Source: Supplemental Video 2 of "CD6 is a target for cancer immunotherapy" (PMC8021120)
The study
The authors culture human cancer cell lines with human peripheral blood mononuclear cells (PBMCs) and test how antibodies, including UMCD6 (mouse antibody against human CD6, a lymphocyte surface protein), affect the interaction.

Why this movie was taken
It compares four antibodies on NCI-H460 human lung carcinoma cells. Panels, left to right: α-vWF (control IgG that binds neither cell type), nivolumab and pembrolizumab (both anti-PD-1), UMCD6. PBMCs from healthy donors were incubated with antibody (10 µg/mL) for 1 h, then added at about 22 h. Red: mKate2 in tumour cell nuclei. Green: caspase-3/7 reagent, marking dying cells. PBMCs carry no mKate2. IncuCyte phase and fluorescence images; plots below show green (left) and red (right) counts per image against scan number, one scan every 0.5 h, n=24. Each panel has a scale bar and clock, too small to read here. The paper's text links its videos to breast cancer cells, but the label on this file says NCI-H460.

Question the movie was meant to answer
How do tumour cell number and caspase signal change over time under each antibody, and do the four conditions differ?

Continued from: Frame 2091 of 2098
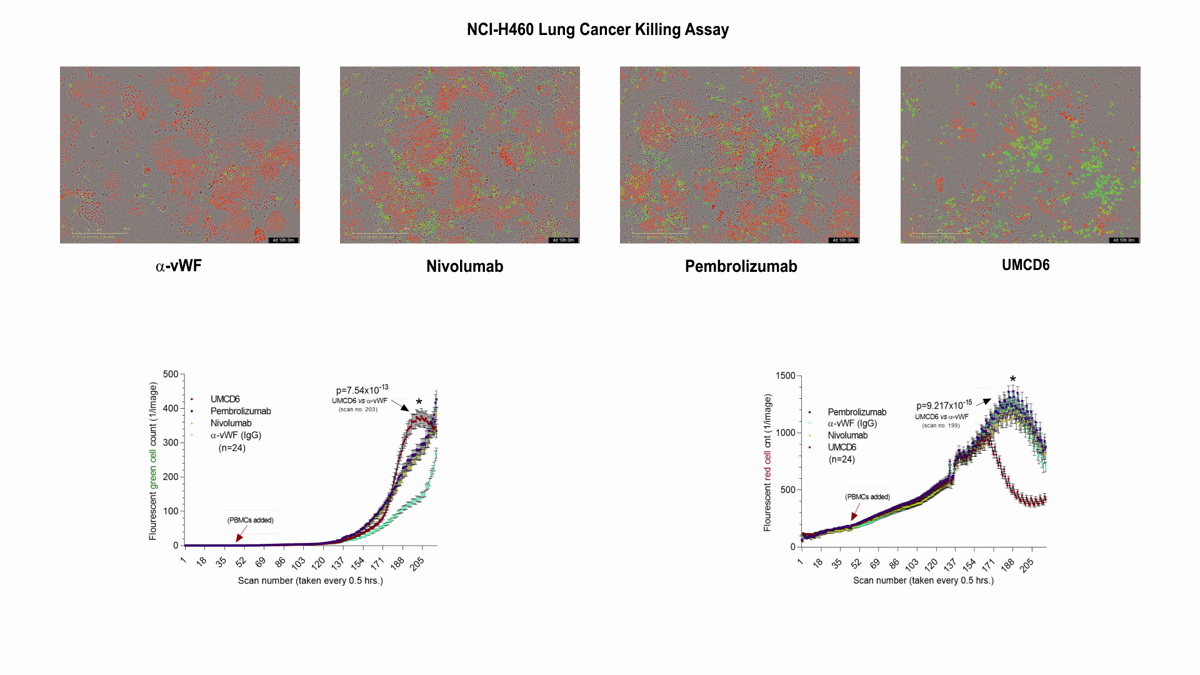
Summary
Dividing NCI-H460 cells compete with PBMCs, whose T and NK cells are the probable killers. Tumour cells grew alone from about 100 to 150-190 nuclei per image before PBMCs arrived at 22 h. For the next 38-40 h division dominated: counts reached roughly 540-610 by 65 h with very little caspase signal, consistent with lymphocytes needing time to arm. An abrupt step in all mKate2 curves near 68-70 h is probably a detection change, because nuclei in the displayed fields rose far less. Caspase signal then rose everywhere, fastest with the PD-1 antibodies and slowest under α-vWF. From about 83 h, death outpaced division under UMCD6: tumour nuclei fell from 930-970 to about 400 by 98-100 h, while caspase counts overtook the PD-1 curves near 88-89 h and peaked near 370. The other cultures grew to about 1150-1300 nuclei near 94 h, then declined to 700-900 by the last scan as their caspase counts jumped. Known CD6 biology suggests that UMCD6 releases lymphocytes from restraint (PMC12086168, PMC10821976), but the movie does not show this mechanism.

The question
The movie answers this clearly for the time courses and UMCD6 versus control, but only partly for the PD-1 antibodies. All conditions look alike at frame 536; at frame 1076 tumour counts are still close, while caspase counts begin to separate. By frame 1341 UMCD6 tumour counts are falling while the others rise; frame 1591 shows caspase-positive clusters with few survivors under UMCD6 and broad colonies elsewhere. Nivolumab and pembrolizumab raise caspase counts above α-vWF without visibly lowering tumour number. Frames 1861 and 2091 give p values only for UMCD6 versus α-vWF, and the mKate2 test names scan 199 although its asterisk stands near scan 188. Donor consistency, the killer cells, and direct antibody effects without PBMCs remain unresolved. No tumour-only wells are shown, so the late control decline cannot be divided between crowding and PBMC killing.

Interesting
1. Under UMCD6 tumour nuclei begin to fall at about 83 h, while caspase counts are still below the PD-1 curves; caspase overtakes them only at 88-89 h, and nuclei lost exceed caspase gained about threefold. Cells may lyse or lose mKate2 without being scored, or pass quickly through the caspase-positive state. The order is clear, its cause a guess. Test: follow single tumour cells with mKate2, caspase and a membrane-leak dye, and block perforin or caspases.

2. PD-1 antibodies roughly double control caspase counts by about 89 h without reducing tumour nuclei below control. In their fields caspase signal is scarcely concentrated on colonies, unlike under UMCD6 (about 1.1-1.2 against 1.5 times chance near 100 h). Dying PBMCs, or tumour death replaced by division, could explain this. The mismatch is fairly secure; the identity of the dying cells is unknown, and the location rests on one field each. Test: score caspase with mKate2 and CD45, and include PBMC-only wells.

3. UMCD6 survivors level off near 400 nuclei, perhaps because they are resistant, poorly contacted or replaced by division. The plateau is clear but brief, and its cause is uncertain. Test: extend imaging, re-challenge isolated survivors with fresh PBMCs, and measure their CD166, CD318 and HLA class I.

